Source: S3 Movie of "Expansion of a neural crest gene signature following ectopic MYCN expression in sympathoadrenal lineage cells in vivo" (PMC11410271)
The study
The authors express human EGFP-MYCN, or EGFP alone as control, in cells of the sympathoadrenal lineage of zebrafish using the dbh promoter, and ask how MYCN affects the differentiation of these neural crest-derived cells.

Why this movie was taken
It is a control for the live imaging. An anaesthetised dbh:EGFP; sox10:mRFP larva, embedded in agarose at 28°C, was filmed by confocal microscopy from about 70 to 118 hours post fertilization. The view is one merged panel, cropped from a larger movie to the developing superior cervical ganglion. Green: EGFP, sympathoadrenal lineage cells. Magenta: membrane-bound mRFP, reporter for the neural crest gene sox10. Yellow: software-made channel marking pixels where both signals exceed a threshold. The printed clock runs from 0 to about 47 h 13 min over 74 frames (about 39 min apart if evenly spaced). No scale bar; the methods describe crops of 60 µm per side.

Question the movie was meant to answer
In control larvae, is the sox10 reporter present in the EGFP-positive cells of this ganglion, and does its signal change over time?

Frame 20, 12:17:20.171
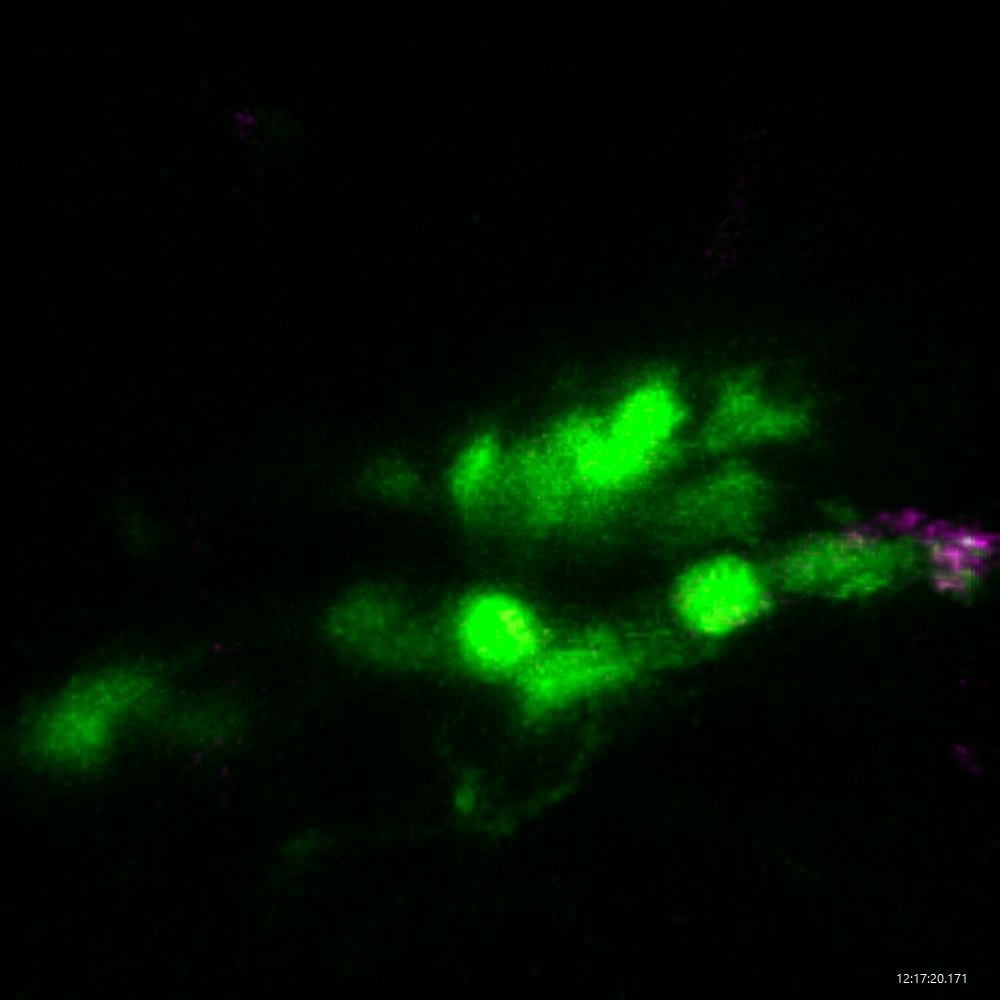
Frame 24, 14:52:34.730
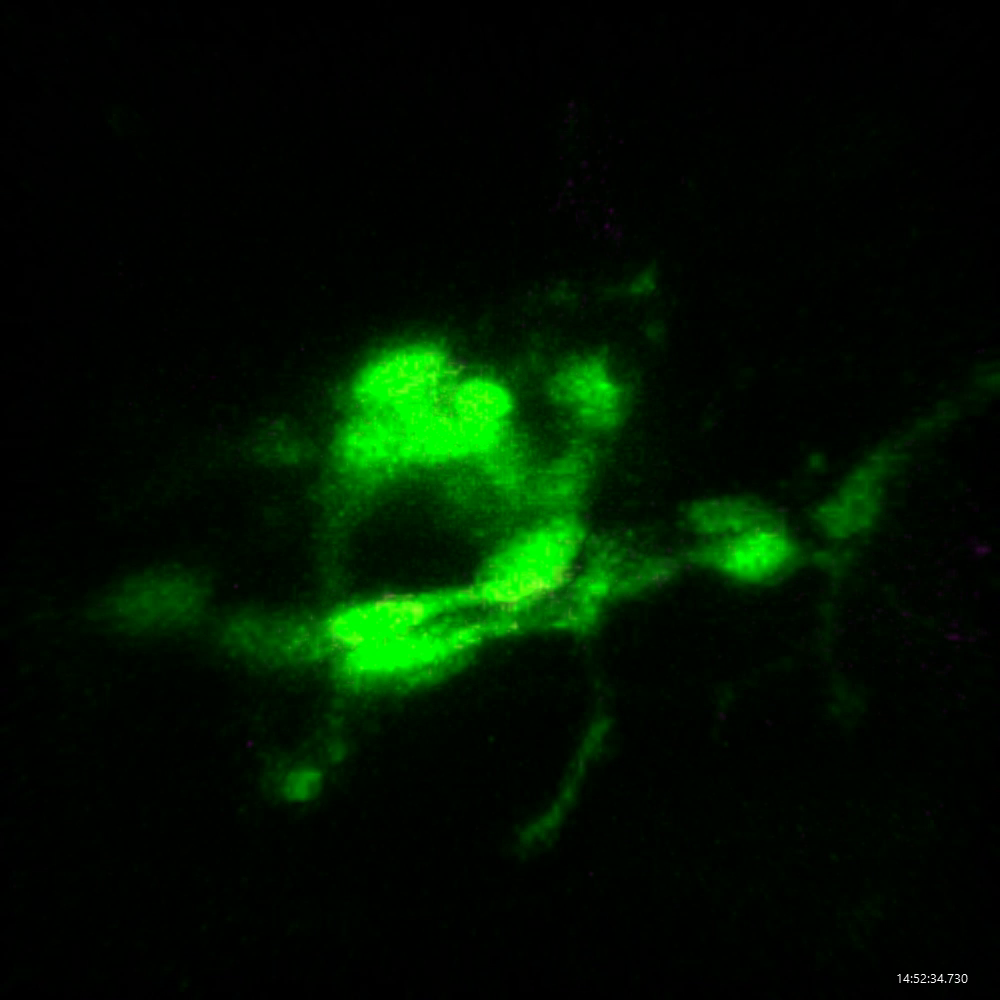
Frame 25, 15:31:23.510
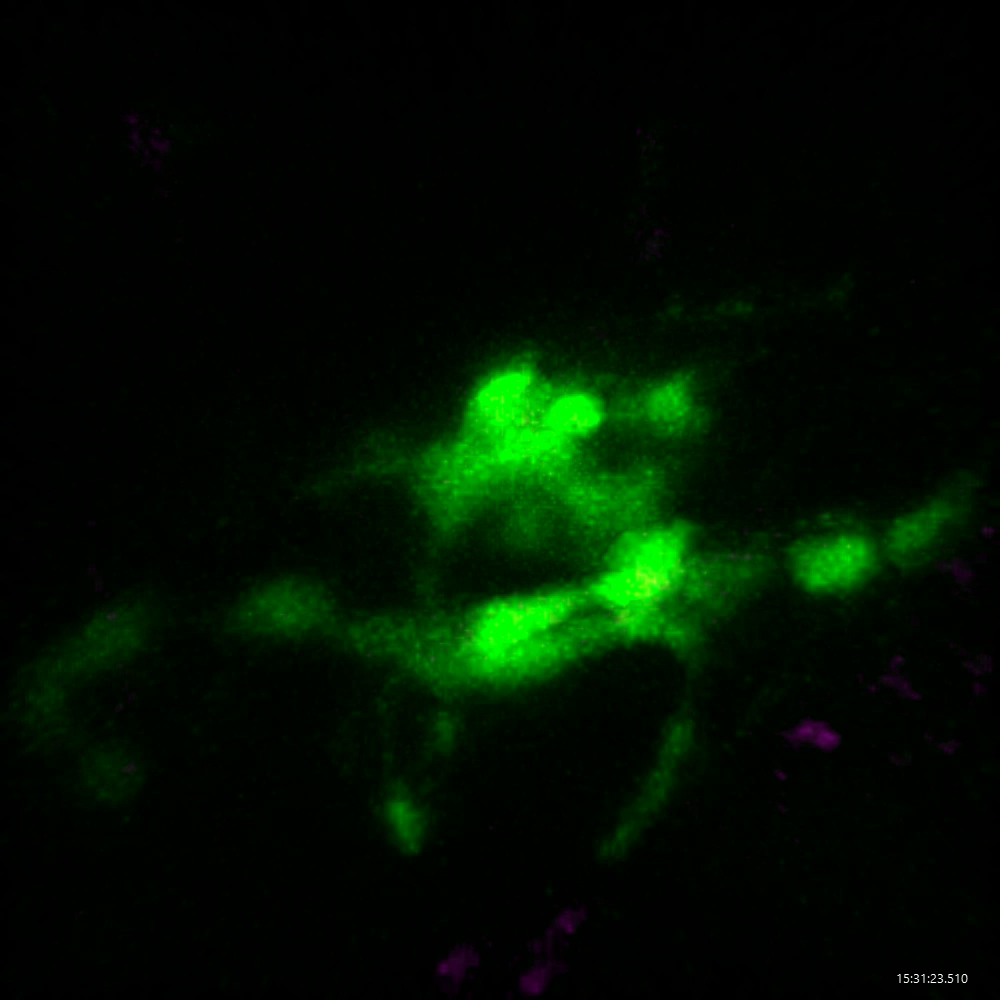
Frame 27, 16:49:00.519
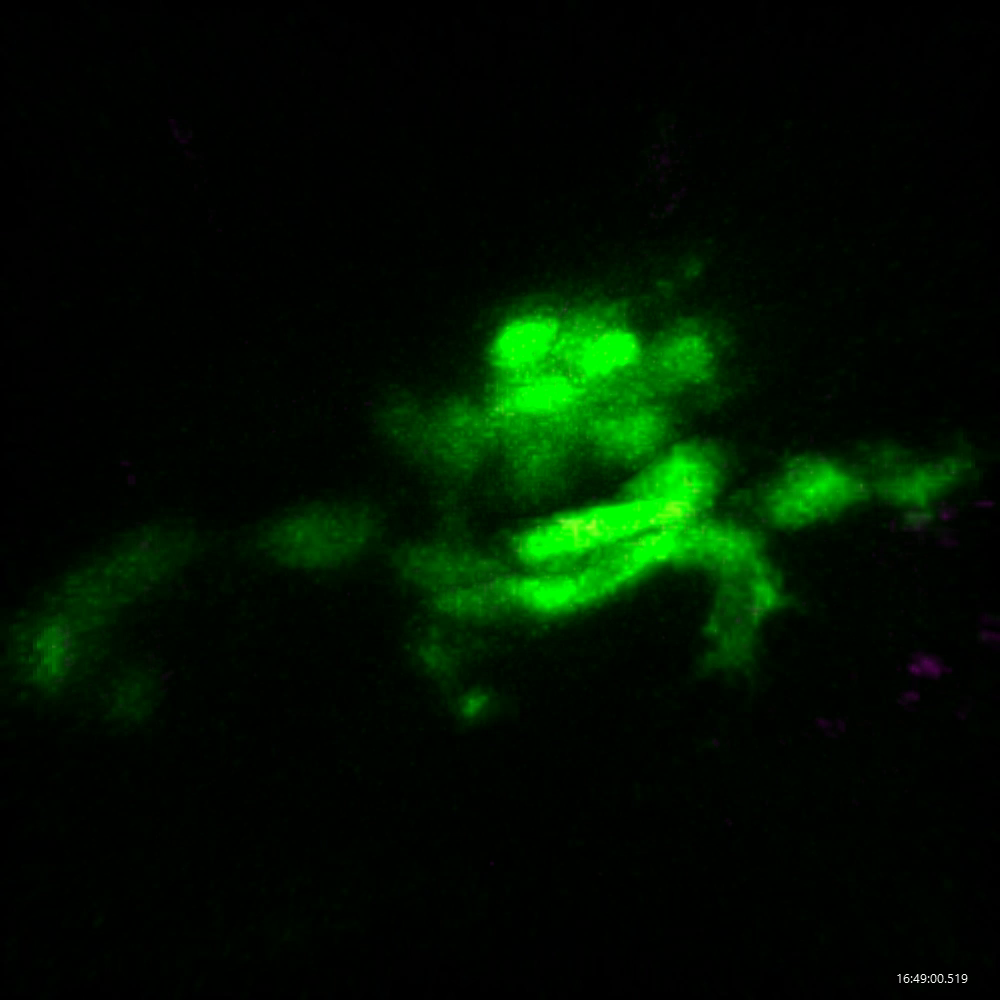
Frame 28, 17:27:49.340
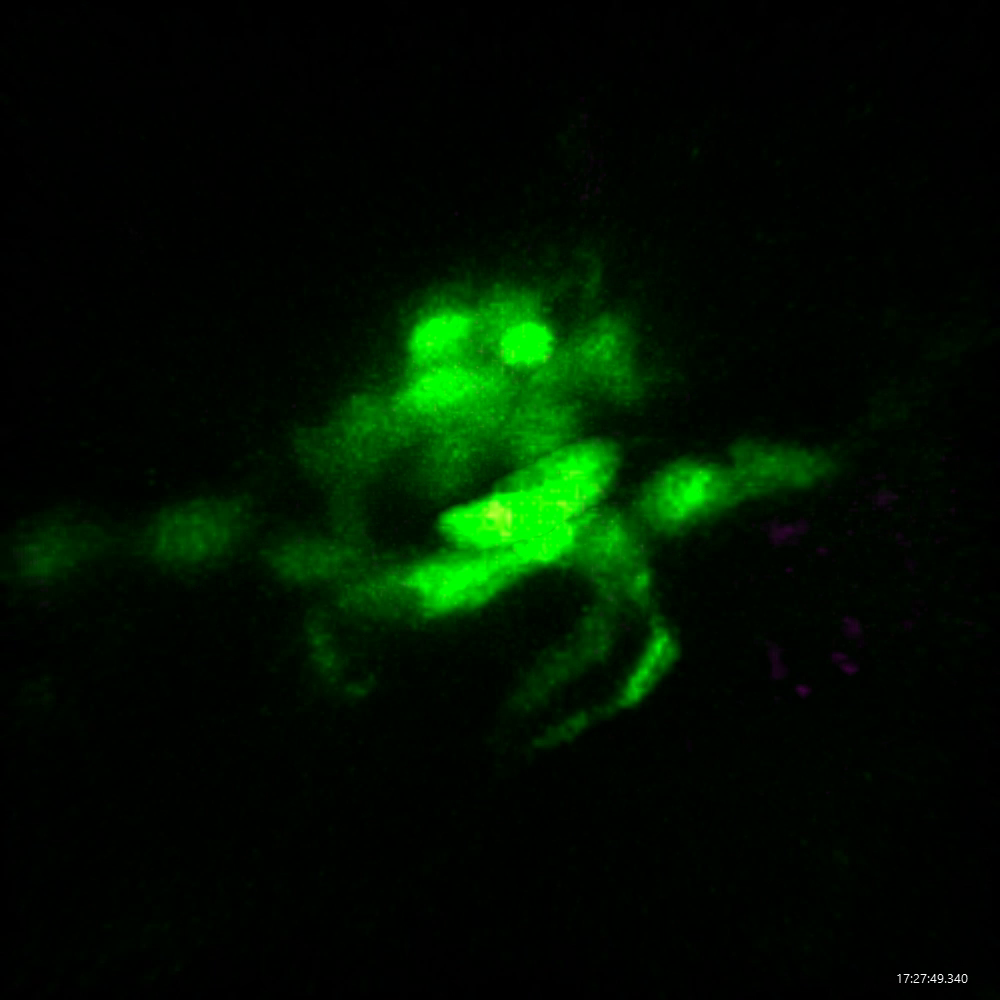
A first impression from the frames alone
Intense sox10:mRFP visits the ganglion briefly and touches several EGFP cells in turn. Seen: bright mRFP absent just before 11:38 hugs the strand-side cell at 11:38, lies about 50 µm along the row at 12:17, and is between the two central cells at 12:56. It then leaves this row, while the static strands stay faint. Inference: new reporter synthesis cannot relocate this fast, so a motile sox10-positive cell, or several cells or processes taking turns, is likely. It comes a few hours after the strongest neuron vanishes and just as a dim EGFP body appears on that side. It may be surveying glia or a late crest progenitor contacting neurons, perhaps clearing debris. Established: crest-derived glia can be phagocytic in other settings. The background does not predict transient visits in a control ganglion.

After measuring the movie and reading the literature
A roving red body beside a nerve ganglion
In one normal zebrafish larva a bright cell-sized body carrying the red crest reporter appears at different places beside the young sympathetic ganglion over about six and a half hours, and more than half of its appearances are faint or missing in the cropped movie.

What cannot be tested comes first. There is one control larva and one event, with no marker for macrophages, glia or pigment cells, no larva without the reporter, no raw stacks, and 39 minutes between frames. Cell type, contact and purpose therefore stay open.

The observation itself is real. In the red-only crop, bright pixels go from none at frame 18 to 671, 2703, 737 and 1589 in frames 19 to 22. The uncropped movie of the same larva shows a compact body at the same times. It was detected in 9 of the 11 frames 19 to 29, and in none of the 8 frames before. Sample drift is far too small to explain its jumps.

The full movie corrects the first account. The crop is about 104 µm wide, not 60, and the first jump is 47 µm. The body does not leave after frame 22. It is also present in frames 23, 24, 27, 28 and 29, where the cropped movie shows almost nothing: the crop displays it strongly in only 4 of 9 frames. The authors traced a region at each time point, so the brevity is probably a product of that tracing, though the mask was not seen. The visit lasts about six and a half hours with a two-frame gap.

A motile cell, or several, is the best reading. Exactly one body was detected in each of the 9 frames, which favours one cell. Left-right alternation, a sevenfold range of area and a pale second spot in frame 22 speak against it, so I put a single cell at even odds. Green signal beneath it is low in 5 of 9 frames but high in 3, where it overlies neurons, so it cannot be called free of EGFP throughout.

One bright neuron vanished about three hours earlier. That suits a scavenger, but it is one sequence and no engulfment is resolved. A phagocyte loaded with reporter debris is ordinary: such debris inside zebrafish microglia is published (PMC11524473). A pigment or crest cell is equally plausible; bright bodies at changing places occur over the yolk, untracked. In the MYCN larva, viewed by eye only, a red cell sits at the ganglion's edge instead.

The source text reports no mRFP in the control ganglion at 90 hpf, and Fig 3 samples 70, 90 and 118 hpf, either side of the visit. What is left as new is small: one sighting of a known kind of wandering cell at this ganglion, and a warning that the cropped movie hides part of it.

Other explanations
(1) Reporter-expressing crest derivative (pigment progenitor, late crest or glial cell), about 0.4. For: very bright; bright bodies at changing positions are detected over the yolk and gut edge of the same larva in 25 of 27 frames 4-30, though these were not linked into tracks and many lie on the border of the measured box. Against: repeated reversals are unusual for directed migration (inference); neighbouring nerve glia are dim and static.
(2) Several cells taking turns, about 0.35, cutting across cell types. For: alternation, size range. Against: 1 body detected per frame in 9 of 9.
(3) Autofluorescence, pigment or blood cell, about 0.1: untested, no mRFP-negative larva; PTU was used.
(4) Static structure or process in neighbouring planes, about 0.05: nothing at these positions in the preceding 8 frames; drift small. Raw stacks not available.
(5) Merge or compression artefact, <0.02.
(6) Debris clearance or surveying: untested; contact cannot be judged from a projection.
(7) Puncta entering S3 on the right in frames 25-31 match a persistent dotted band below the ganglion; kidney tubule vesicles is a guess.

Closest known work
Nearest paper opened: PMC11524473 (searched passages). Same: the sox10:mRFP reporter at 4 dpf, sox10+ debris inside pu1+ microglia, and sox10-lineage cells described as phagocytic. Different: brain microglia and their vacuole contents, not a bright roving body at a sympathetic ganglion. What is left as new: one instance, in one larva, of a motile mRFP-bright body at the early superior cervical ganglion, identity unknown. Source PMC11410271 opened. Not opened: PMC6754278 (Zhu et al. 2019, migratory neural crest cells phagocytose dead cells; seen only in a reference list); PMC4553390 (abstract opening only, microglia engulf dying spinal neurons). The ten searches showed no paper describing such visits to zebrafish sympathetic neurons; titles and abstracts only.

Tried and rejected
Drift or focus jump: shift about 1.5 px or less in frames 19-23. Overlay: same signal in S5. Static strand flicker: strands lie elsewhere and are dim. The dotted band as the source: it persists and is dimmer. Lost neuron as a cropping artefact: it is also lost in S2. First pixel script failed and was rerun. The first detector, with imperfect alignment, misfired on the nerve and returned many false components from frame 24 on; the aligned one is used for positions. Not run: detector on the MYCN larva, tracking of yolk-region bodies, registration of the moving crop window in frames 24-29.

